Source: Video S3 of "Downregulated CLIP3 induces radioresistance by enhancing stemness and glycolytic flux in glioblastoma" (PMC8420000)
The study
The authors use human glioblastoma cell lines and patient-derived glioblastoma stem-like cells to study how the proteins Spy1 and CLIP3 relate to radiation response, stemness and glucose metabolism. CLIP3 is a membrane-associated protein; GLUT3 is a glucose transporter that can be carried between internal vesicles and the plasma membrane.

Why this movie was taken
It is the CLIP3-knockdown condition of a live-imaging set in U87MG cells; companion movies show U87MG without this treatment and after X-ray irradiation (6 Gy), and the same three conditions in T98G cells. Here U87MG cells stably expressing GLUT3-GFP were treated with CLIP3 siRNA and imaged on a confocal microscope (LSM 800) at 37 °C on a glass-bottom dish. The movie is a single greyscale panel; the white signal is taken to be GLUT3-GFP. It has 99 frames. No clock or scale bar is visible in the frames supplied, and the frame interval is not given.

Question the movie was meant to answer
Where is GLUT3-GFP in a U87MG cell treated with CLIP3 siRNA, and how, if at all, do the GLUT3-GFP-containing structures move over time?

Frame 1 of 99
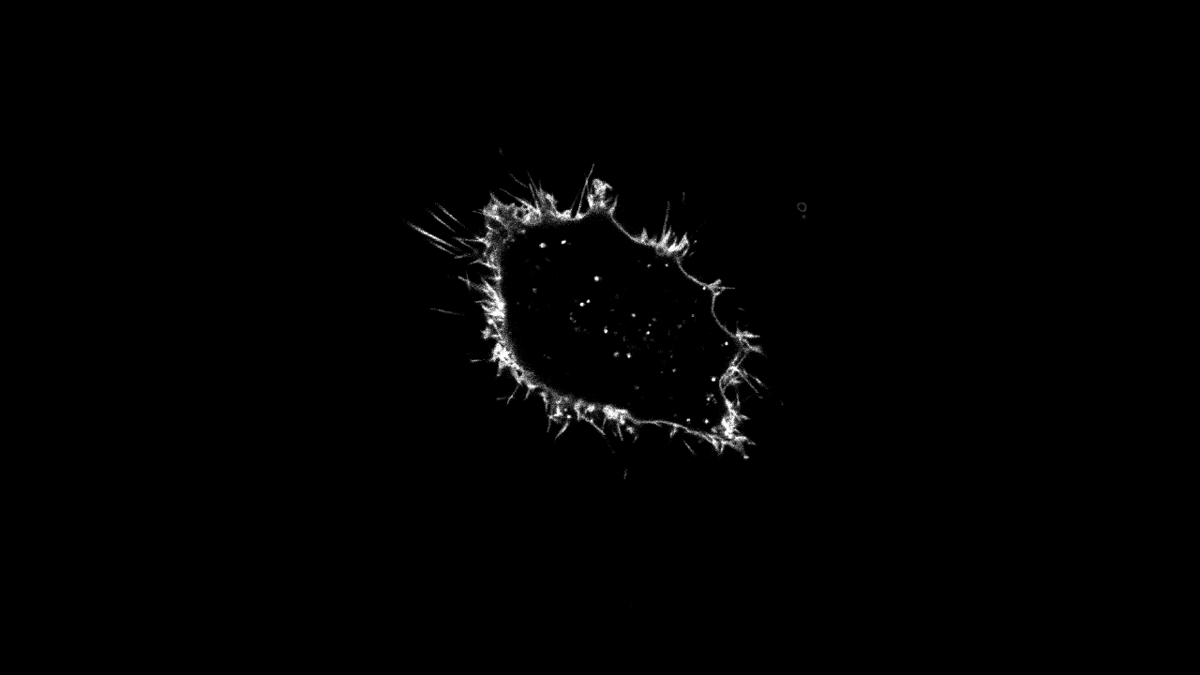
GLUT3 carries glucose down its gradient into the cell, so it feeds glycolysis only while it sits in the plasma membrane. In other cells, glucose transporters cycle: endocytosis takes them into endosomes, and they are either recycled to the surface on vesicles moved by microtubule motors and actin, or sent to lysosomes. CLIP3 is a membrane-associated protein that, in adipocytes, has been linked to Akt signalling and GLUT4 delivery to the surface. The experiment asks how GLUT3 is distributed and moves when CLIP3 is knocked down in a glioblastoma cell.

At the start, this U87MG cell holds most of its visible GLUT3-GFP at the surface. The transporter lines the whole margin and extends into long filopodia and folded, ruffle-like membrane, where stacked membrane probably adds to the brightness. Smooth, concave stretches of edge span the spiky sites, suggesting a cortex under tension between adhesions. Inside, GLUT3 sits in a few dozen separate puncta, probably endosomes or transport vesicles, with fainter ones loosely grouped in the central cytoplasm and others close to the margin. The unlabelled nucleus cannot be outlined with confidence. One optical section cannot show which way the puncta travel, or whether this surface-rich pattern results from losing CLIP3.

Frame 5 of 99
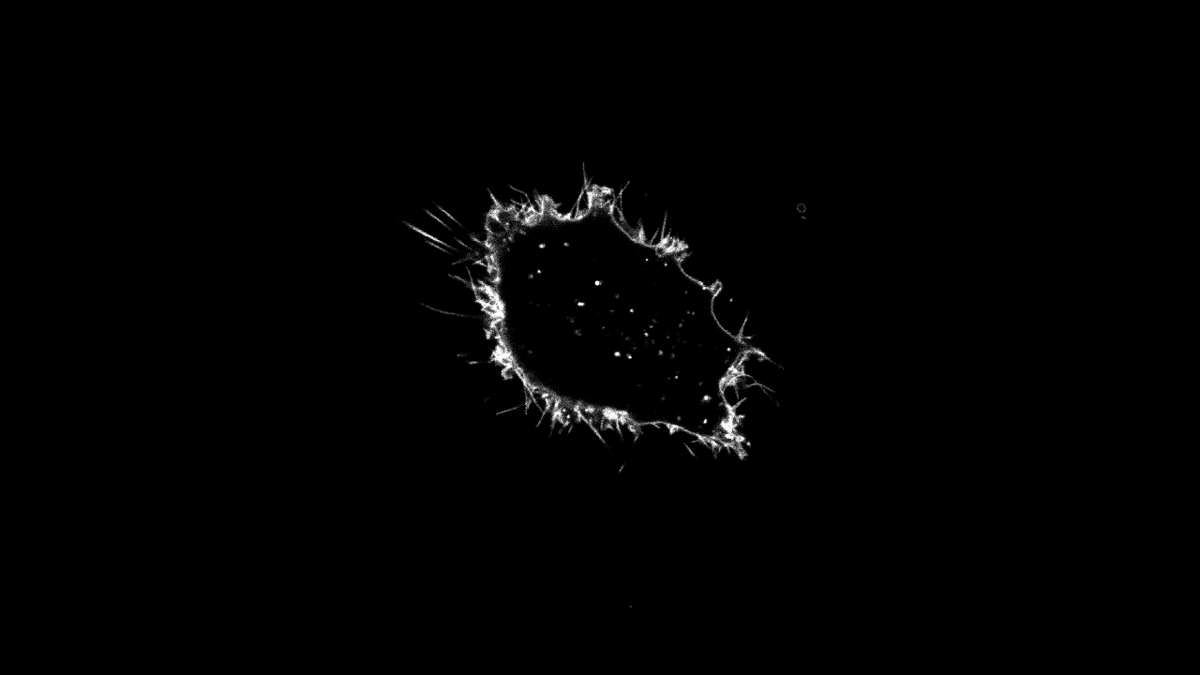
The cell keeps most of its visible GLUT3 at the surface while the membrane carrying it is rebuilt. Filopodia swing, bend and change length, new ones show beside the upper ruffle and along the lower-left margin, and the ruffles refold. Actin turnover probably drives this, though some protrusions may simply tilt into the optical section. The smooth concave edges between spiky sites barely shift, which fits anchored, tensioned cortex.

Inside, most of the brighter GLUT3 puncta only jitter around the same positions, as if tethered or confined by the cytoskeleton, with no collective flow toward or away from the margin. One neighbouring pair in the central cytoplasm closes up stepwise until the two touch, which could be endosome docking or early fusion, or just close passage. Another bright punctum nearby is lost after the first frame, and the puncta near the lower-right tip rearrange. Either could reflect transport or movement out of focus, so neither shows delivery to the membrane.

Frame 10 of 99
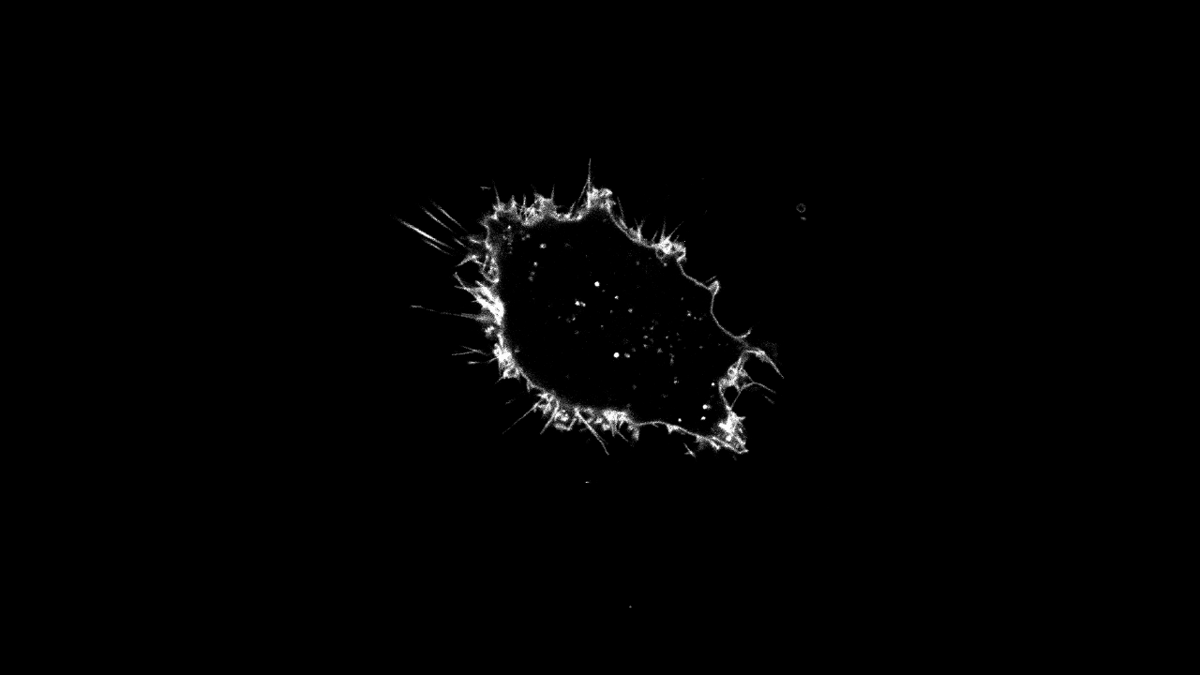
The cell still holds GLUT3 mainly at its surface, and its internal GLUT3 carriers still make short, local moves rather than travelling as a stream. The central pair that closed up does not merge: from the seventh frame it shows again as two puncta side by side, still touching and without losing brightness. Two docked endosomes, or one compartment with two lobes, fit better than the early fusion suggested before.

Toward the upper-left side, a small cluster stretches into a short row as its leading punctum shifts a little toward the upper margin, possibly along a cytoskeletal track. Near the lower-right tip, two bright puncta draw closer, while one beside the right edge is lost. That could be delivery to the membrane, but loss of focus is equally possible.

At the upper-left corner, the ruffled membrane resolves into a thinner edge with discrete puncta just behind it. These may be newly internalised vesicles or folds cut in cross-section. A small GLUT3-lined ring joined to the base of the upper-right ruffle, there since the first frames, could be a macropinocytic cup or a fold, though uptake is not seen.

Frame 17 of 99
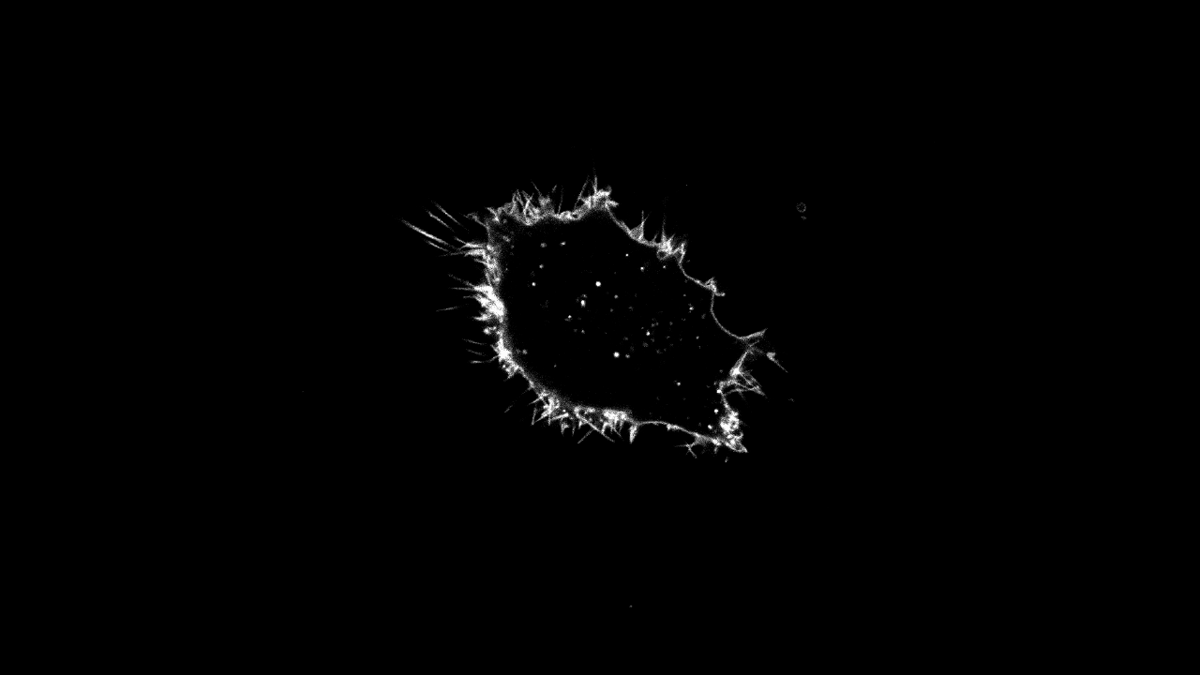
The cell keeps GLUT3 surface-rich, while its internal carriers mix tethering with brief, local movement. The two brightest puncta in the central cytoplasm hardly move, whereas the close pair beside them stays side by side through frame 15, then turns and becomes unequal by frame 17. That suggests two linked endosomes or one tubulating compartment, so I would treat contact as recurrent rather than brief; fusion is still not shown.

Several small puncta sharpen beneath the upper margin in frames 15 to 17. One appears to step toward that margin, perhaps by motor transport, though different carriers could be entering focus. The upper-left row dims and returns near its old sites, showing that disappearance need not mean membrane fusion. At the lower-right tip, bright puncta drift closer to the edge without visible insertion.

The long left filopodium shortens or leaves the section as others reshape, but the cell body holds its outline.

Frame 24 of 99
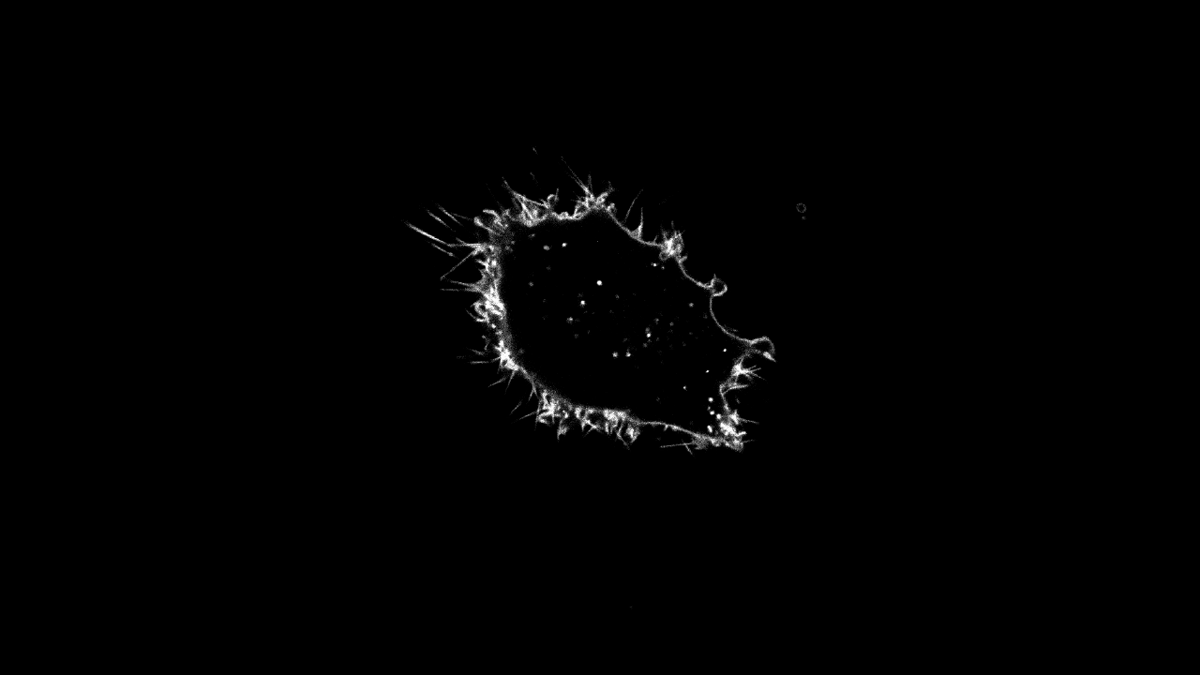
Membrane turnover at the surface is now the most active part of the system. At the right corner, a GLUT3-lined protrusion curls over from about frame 19 and forms an open loop by frame 24, while a smaller hook further up that side rounds up the same way. Such curling suggests actin-driven folding or a buckling protrusion; a macropinocytic cup is possible, but neither loop pinches off or moves inward. Long filopodia extend along the lower-left margin in frames 20 to 23, then shorten or leave the section by frame 24.

Behind the lower-right tip, more bright puncta collect near the edge, probably by local transport or endocytosis, although carriers rising into focus would look the same. One punctum beneath the upper-right margin seems to step closer to it between frames 22 and 23, as a motor-driven carrier might. Another stays beside the left margin, then vanishes in frame 24 without visible spread into the membrane, so fusion is unproven.

The central carriers remain confined; the linked pair looks like one punctum in frame 24, which could be merging or loss of focus.

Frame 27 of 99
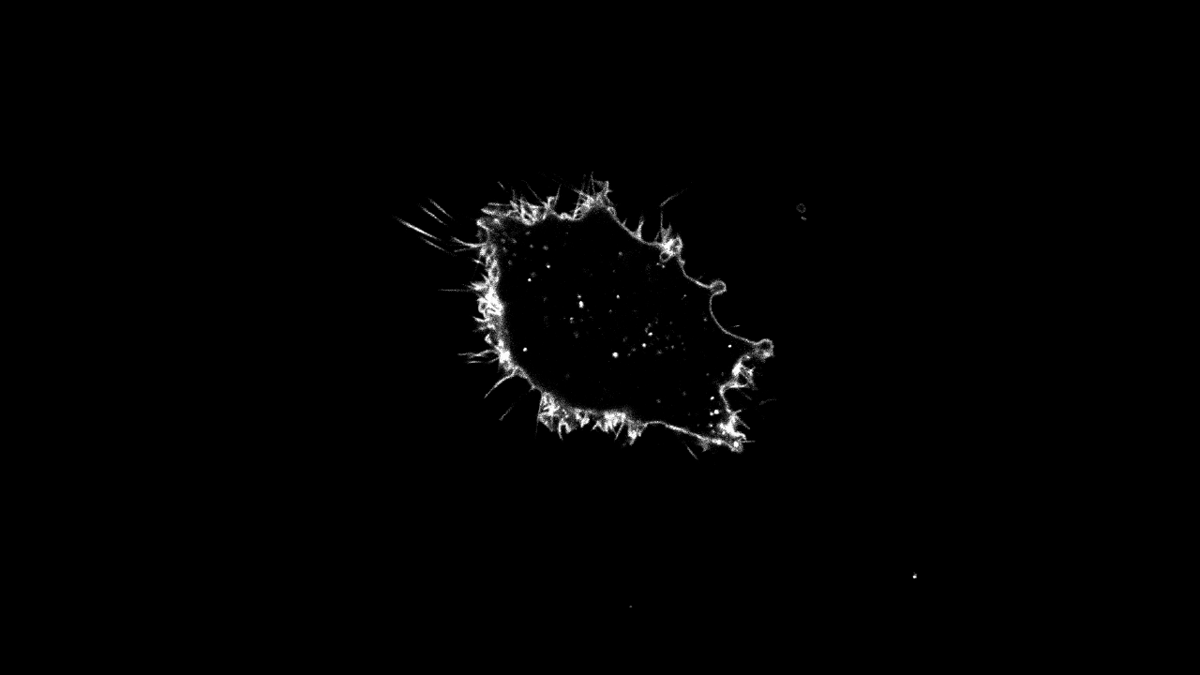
The cell resolves its two curled protrusions by tightening them rather than taking them in. The hook and the larger loop on the right side close into compact, GLUT3-lined knobs still attached to the margin, which makes macropinocytosis less likely than folding or retraction, probably driven by actin and membrane tension.

Inside, a bright GLUT3 punctum sits beside the left margin again from frame 25 and stays there. If it is the carrier lost in frame 24, that loss was focal drift, not fusion. The brightest central carrier, confined until now, shifts toward a fainter stationary neighbour in frames 25 and 26, then is gone in frame 27. The neighbour brightens about two- to threefold from frame 24 to 27, but gains only about a fifth of the lost carrier's signal and returns to a brightness it had earlier. Exit from the section therefore fits better than full merging, though partial transfer is possible. Another central punctum elongates into an unequal doublet, consistent with tubulation, docking or simple overlap. The carriers behind the lower-right tip remain clustered, with no clear insertion into the membrane.

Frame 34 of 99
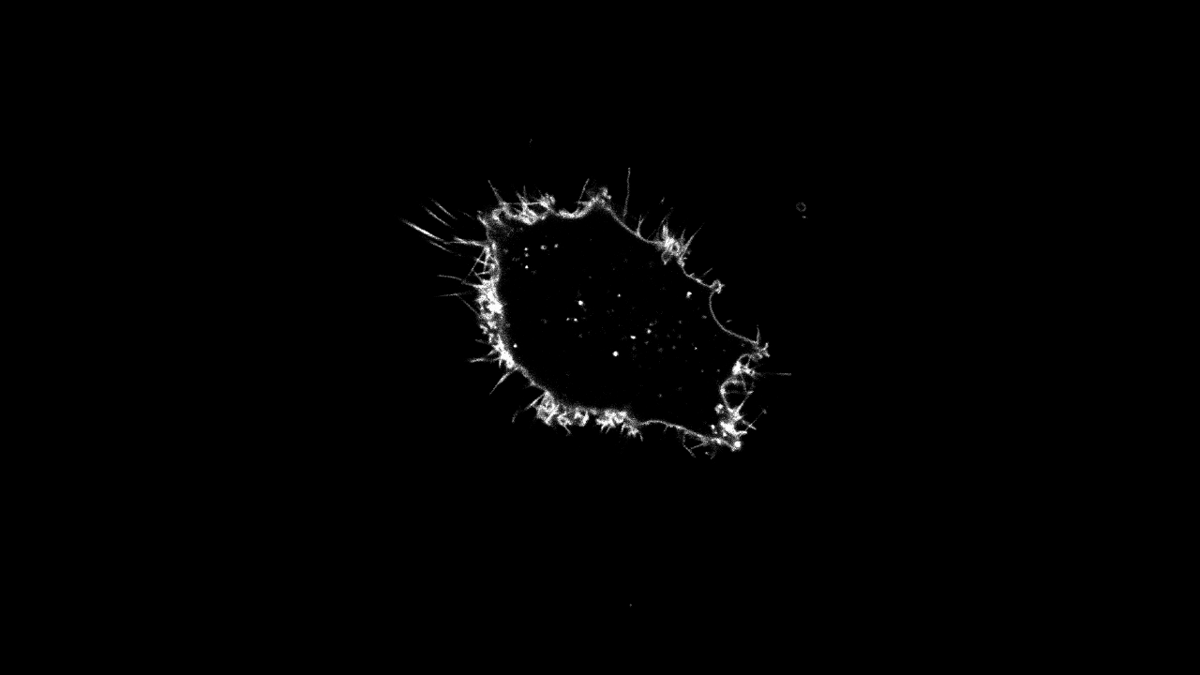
The cell now shows its clearest directed transport of GLUT3 carriers. Behind the upper-left margin, two puncta advance stepwise toward that corner while a neighbour stays put, so whole-cell drift cannot explain it. Microtubule motors are the likely drivers, but both carriers remain well short of the membrane. Travel is not only outward: in the central cytoplasm, one member of a close pair leaves its partner in frames 33 and 34 and heads leftward.

A GLUT3 punctum that has sat just beneath the small ring at the base of the upper-right ruffle meets it. The gap closes over frames 29 to 32, and the punctum then stays as a bright spot on the ring's rim without spreading along it. That suggests an endosome docking on a cup or vacuole, with fusion not shown.

The left-side carrier steps up to the margin in frame 28 and holds there through frame 34, as if captured by cortical actin. Near the right margin, two adjacent puncta in frame 32 become one brighter spot in frame 33, consistent with endosome merging or overlap.

At the surface, the two compact knobs break into small spiky tufts, further favouring actin-driven remodelling over engulfment.

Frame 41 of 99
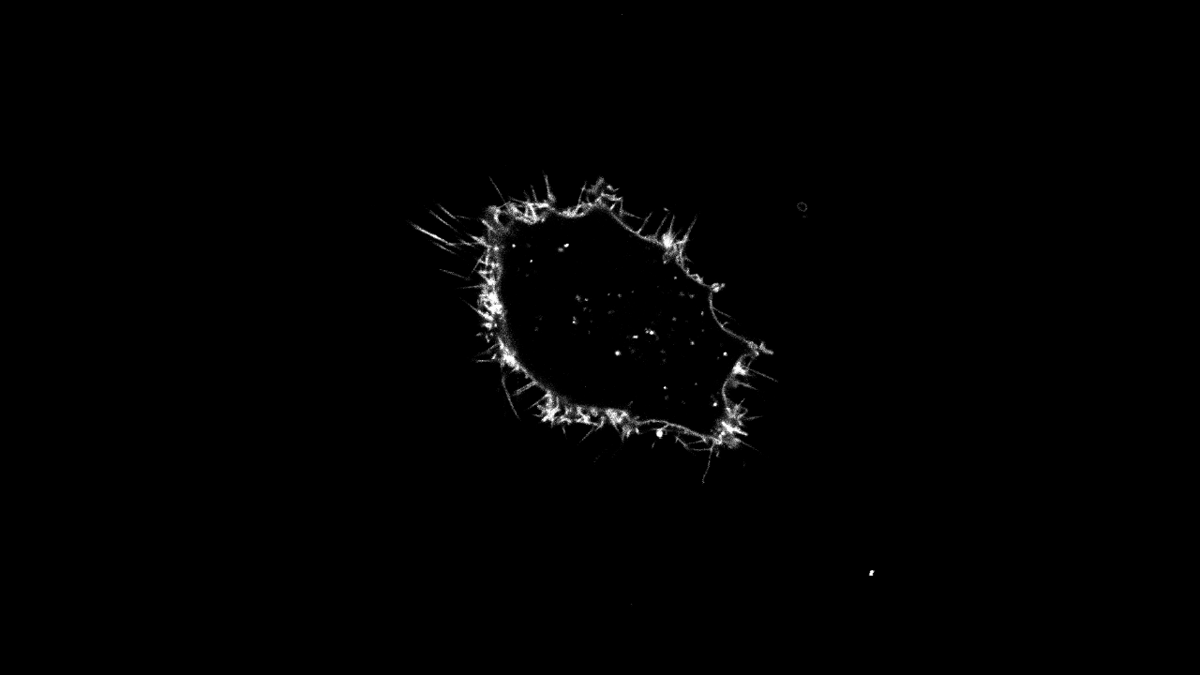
The directed transport seen earlier proves brief: the cell's internal GLUT3 carriers return to short, mixed moves. Behind the upper-left corner, the advancing puncta slow and regroup; one lies nearer the corner in frame 41, perhaps a further step, but still short of the margin. The neighbour that had stayed put now shifts away from the corner in frames 38 and 39 and comes to lie beside another punctum, perhaps docking. In the central cytoplasm, the carrier that left its partner stops, a separate left-central pair turns from side by side to stacked in frame 40, and the brightest central carrier stays put. Alternating motor runs and tethering would explain this.

Delivery to the surface remains unproven. The carrier beside the left margin fades in frame 35 without visible spread, but it has vanished and returned before. Another hovers just behind the right margin from frame 36 without inserting.

The right-side fold opens into one smooth concave edge by frame 37, probably through retraction. Filopodia meanwhile lengthen on the upper-right margin and at the lower-right tip, and the upper ruffle spreads into a feathery tuft. A bright body appears outside the lower margin in frame 38 and lodges against it by frame 41; it is probably extracellular material, not a secreted carrier.

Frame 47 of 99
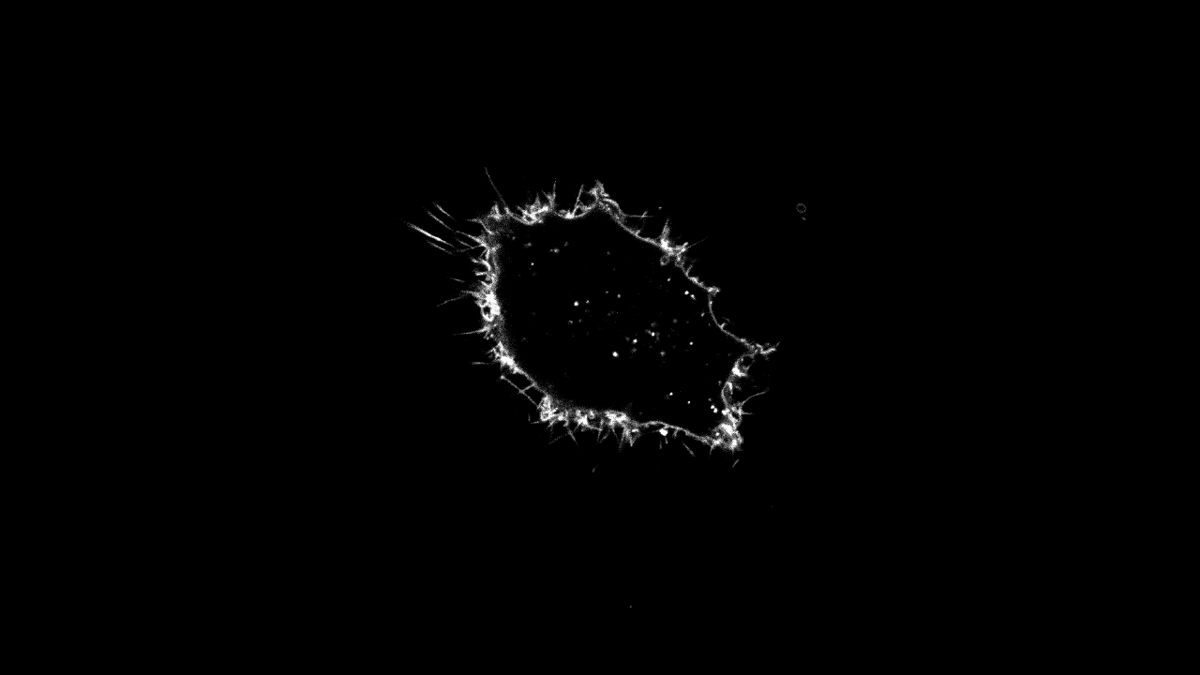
The cell still keeps GLUT3 mostly at its surface, while its internal carriers make a close contact and two short runs. In the left part of the central cytoplasm, two faint puncta draw together and brighten by frame 43, then look like one bright punctum by frames 46 and 47. Endosome fusion is plausible, but one partner may simply have left focus. Behind the lower-right tip, one carrier moves steadily toward the lower margin from about frame 43. Another holds still until frame 46, then steps toward the tip, as a tethered vesicle picked up by a motor might.

Others sharpen behind the upper-right margin in frame 42 and stay there. The carrier nearest the upper-left corner fades by frame 47, still short of the edge, so delivery remains unproven.

At the surface, a long lower-left filopodium swings inward and bridges neighbouring protrusions. The long-lived ring at the base of the upper-right ruffle, with its docked spot, now hangs from the ruffle by a fainter connection, as a cup with a narrowing neck would. A second small ring shows beside it in frames 44 to 46 and another enlarges in the left ruffle; these are probably folds, with no visible internalisation.

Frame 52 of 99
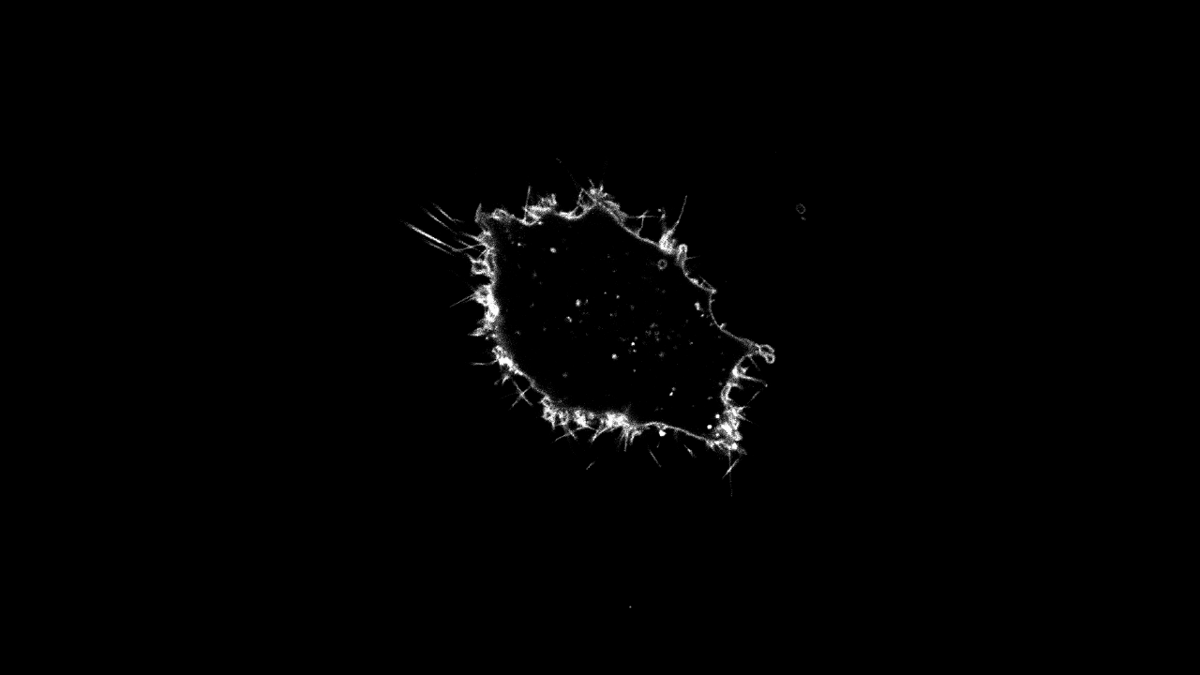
The cell now gives its best evidence for membrane uptake. The GLUT3-lined ring that has hung from the base of the upper-right ruffle since the first frames stays joined to it through frame 49; in frame 50 the link is gone and the ring lies as a closed circle just inside the margin, a little farther inward, with a dark gap between them. The sudden break after so long an attachment fits a stalled cup that seals into a macropinosome carrying GLUT3 in its limiting membrane. A neck that has merely left this section cannot be excluded. The spot docked on its rim is no longer distinct, which could be spreading into the rim or loss of focus. At the right corner, by contrast, the forked protrusion curls into two loops by frame 50 that stay attached outside the cell body.

GLUT3 carriers still travel both ways. A pair behind the right margin moves toward the concave edge by frame 49, then stalls there as an elongated spot without visible insertion. Near the upper-left side, one punctum steps inward over frames 47 to 50, then fades. Opposing motors could explain both runs.

